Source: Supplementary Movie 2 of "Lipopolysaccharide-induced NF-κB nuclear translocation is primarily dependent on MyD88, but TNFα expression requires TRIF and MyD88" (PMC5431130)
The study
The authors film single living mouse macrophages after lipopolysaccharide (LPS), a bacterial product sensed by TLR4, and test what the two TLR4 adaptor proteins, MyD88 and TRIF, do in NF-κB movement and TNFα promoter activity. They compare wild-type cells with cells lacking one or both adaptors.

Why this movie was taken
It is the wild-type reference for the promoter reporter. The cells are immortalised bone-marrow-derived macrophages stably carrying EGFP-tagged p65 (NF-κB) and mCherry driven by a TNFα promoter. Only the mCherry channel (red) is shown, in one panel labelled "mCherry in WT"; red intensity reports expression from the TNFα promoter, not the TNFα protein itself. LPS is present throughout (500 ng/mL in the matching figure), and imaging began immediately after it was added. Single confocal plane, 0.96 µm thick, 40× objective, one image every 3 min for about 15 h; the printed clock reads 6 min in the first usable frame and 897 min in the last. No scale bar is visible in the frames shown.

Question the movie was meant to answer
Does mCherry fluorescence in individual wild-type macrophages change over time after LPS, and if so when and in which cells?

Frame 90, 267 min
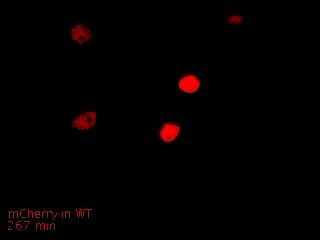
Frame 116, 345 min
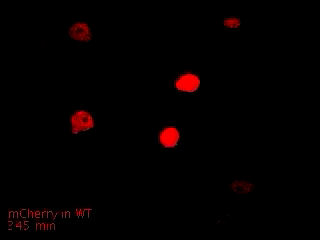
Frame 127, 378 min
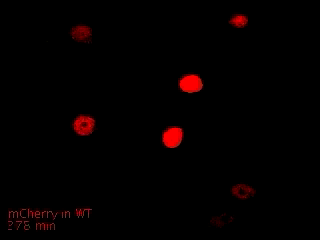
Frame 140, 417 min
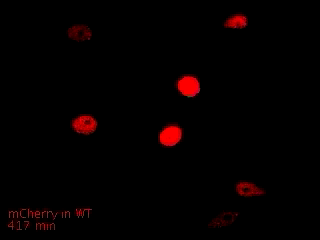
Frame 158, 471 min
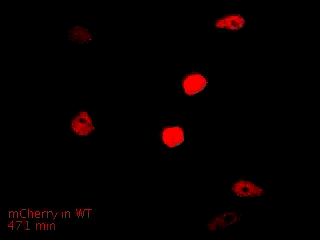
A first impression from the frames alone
The nucleolus-like spot appears to travel about three quarters of a turn around the left macrophage over roughly 5.5 h. In the sampled frames the spot lies toward the right or upper right at 267 to 345 min, mostly toward the top at 360 to 477 min, upper left at 489 to 540 min, lower left at 564 min and at the bottom at 591 to 615 min, while the cell stays in place. The ordered drift through reshaping suggests slow, persistent rotation of the nucleus, or of the whole cell, rather than random jitter. Nuclear rotation driven by microtubule motors is known in other cell types. A slow directed turn in an LPS-treated macrophage over the hours when reporter peaks and falls is not predicted by the background. The notes treat these positions as isolated moves.

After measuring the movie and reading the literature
Nucleus slowly circles inside one rounded macrophage
In one of eight tracked wild-type macrophages after LPS, a rounded cell that stayed in place, the off-centre nucleus and its dark nucleolus-like core drifted about four fifths of a turn around the cell in under six hours and later turned partly back.

In one rounded macrophage of eight wild-type cells tracked, and of three rounded ones, the nucleus slowly circles the cell. Two tests the stronger reading needs are missing or disagree: no unstimulated movie exists, and tests of persistence against a random walk split.

The motion itself is firm. The dark spot in the left cell goes from the right, over the top, to the left and the bottom, a net +294 deg counter-clockwise over frames 90-206. Movie 1 shows the same cell in EGFP-p65: +331 deg on the same frames, with a median difference between channels of 10 deg. It begins near frame 70, passes a full turn, and reverses by roughly 100 deg after about frame 228. The cell stays put and its long axis does not turn.

The green channel changes the meaning. The spot is the core of a p65-poor nucleus, under 1 px from its centre, while the nucleus sits about 4 px from the cell centre. So the whole off-centre nucleus circles; spin about its own axis is not what is mainly seen. Calling the core a nucleolus is inferred. In brightfield during the fastest stretch the inner texture may turn while the outer ring does not, but correlations of 0.15-0.26 and inconsistent lags leave whole-cell turning open.

Is it directed? Over frames 72-228, 11-14 of 14-15 half-hour steps go one way depending on sampling phase, and the path is straighter in angle than in any of the other 15 cells. Shuffling this cell's own step signs gives P=0.003 to 0.02; its two rounded neighbours as null give P<=0.003. Against this, allowing for the choice of cell gives 0.05-0.12 with own steps, and 0.27-0.63 when a noisy TRIF-deficient cell enters the null. Several other cells have equal or larger net angles, though with unreliable tracking. Neighbours drift back and forth or sit still before one swing. No clear repeat appears in the three other genotype movies.

The paper uses nuclear position only to read intensities; Figs 1-3 and S2, S5 were opened and show no turning. Nearest known is the Caco-2 study: isolated cells whose nuclei rotate at about 50 deg/h, actin-driven and insensitive to nocodazole. A microtubule-motor cause should therefore not be assumed. What is left as new is one macrophage with a circling off-centre nucleus. Mechanism and LPS dependence are untested; 3D imaging with a DNA label, surface beads and unstimulated cells would decide.

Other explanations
1. Spin of the nucleus about its own axis (first reader's first option): disfavoured as the main cause, about 10%, since the core is near the nucleus centre and the nucleus itself moves. Some spin may accompany it: core offset is slightly better aligned in the frame turning with the nucleus (R 0.69) than in the fixed frame (R 0.60); not decisive, open to blur bias.
2. Rigid whole-cell turning (first reader's second option): about 30%, not excluded. In brightfield during the fast stretch (frames 184-206, 15 min lag) inner texture matches best at +40 to +50 deg, like the nuclear turn of +40, but correlation is only 0.15; the outer ring matches best at 0 deg (0.26). At other lags and in 90-183 the peaks are scattered or near 0; the earlier test peaked at +5 deg. The outer-ring result leans against rigid turning, but a fixed outline biases it to 0.
3. Nucleus and inner cytoplasm move within a cell whose edge stays fixed: about 50%, by inference from the same weak data.
4. Random wandering of an unanchored nucleus in a round cell: about 55%; a statement about persistence that cuts across 2 and 3. Not rejected once cell choice and TKO A are included (P 0.27-0.63), rejected against the two wild-type neighbours only.
5. Several spots taking turns in the section: under 5%; one core in one nucleus, both channels follow it.
6. Drift, saturation or outline change: under 5%; cell stationary, axis does not turn, mean red well below 255. Tilt through the 0.96 micron plane may add single jumps.

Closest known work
PMC12387757 (eLife 2025, opened at passages): nuclei of singly isolated Caco-2 cells rotate clockwise at about 50 deg/h for more than 8 h with circulating cytoplasm and a moving dorsal membrane; needs actin, unaffected by nocodazole. Same: hours-long slow turn at similar speed in a single cell without persistent migration. Differs: spread epithelial cells, one direction in all rotating cells, spin read from nuclear texture; here one macrophage, displacement of an off-centre nucleus, with reversal. Its discussion cites single MDCK cells in 3D whose nuclei and whole cells turn either way, and melanophore and fibroblast nuclear rotation (cited works not opened). PMC6237597 (not opened, abstract seen): rotating Caco-2 nuclei. PMC5431130 (opened): source paper, silent on this. Left as new: only the cell type and the circling of an off-centre nucleus, in one cell. Two searches aimed at macrophage rotation showed no match; the older nuclear-rotation literature was not reachable in these searches, so absence is weak evidence.

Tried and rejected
First green tracker (mis-scaled starts, Otsu nucleus) replaced by dipole and disc filter. Brightfield polar matching is too weak to settle whole-cell turning; its '+30' control only rolls the polar map, so it checks the arithmetic, not sensitivity. Other cells also have large net values over 117 frames: WT far 648, TKO A 630, TKO C 437, TKO D 389, DKO s 382 deg against 379 in left. So a large net angle alone does not single out the left cell. In those cells 6-30% or more of steps exceed 60 deg (10% in TKO A, 16-30% in the others named), against 0% in left, so unwrapping is unreliable; they were not counted as rotation but do not prove absence. TKO A was inspected: nucleus often fills the section, and the cell touches a neighbour late. Green angles before ~frame 70 discarded because p65 is changing compartment. Persistence against a random walk: tested with five null pools, disagreeing.

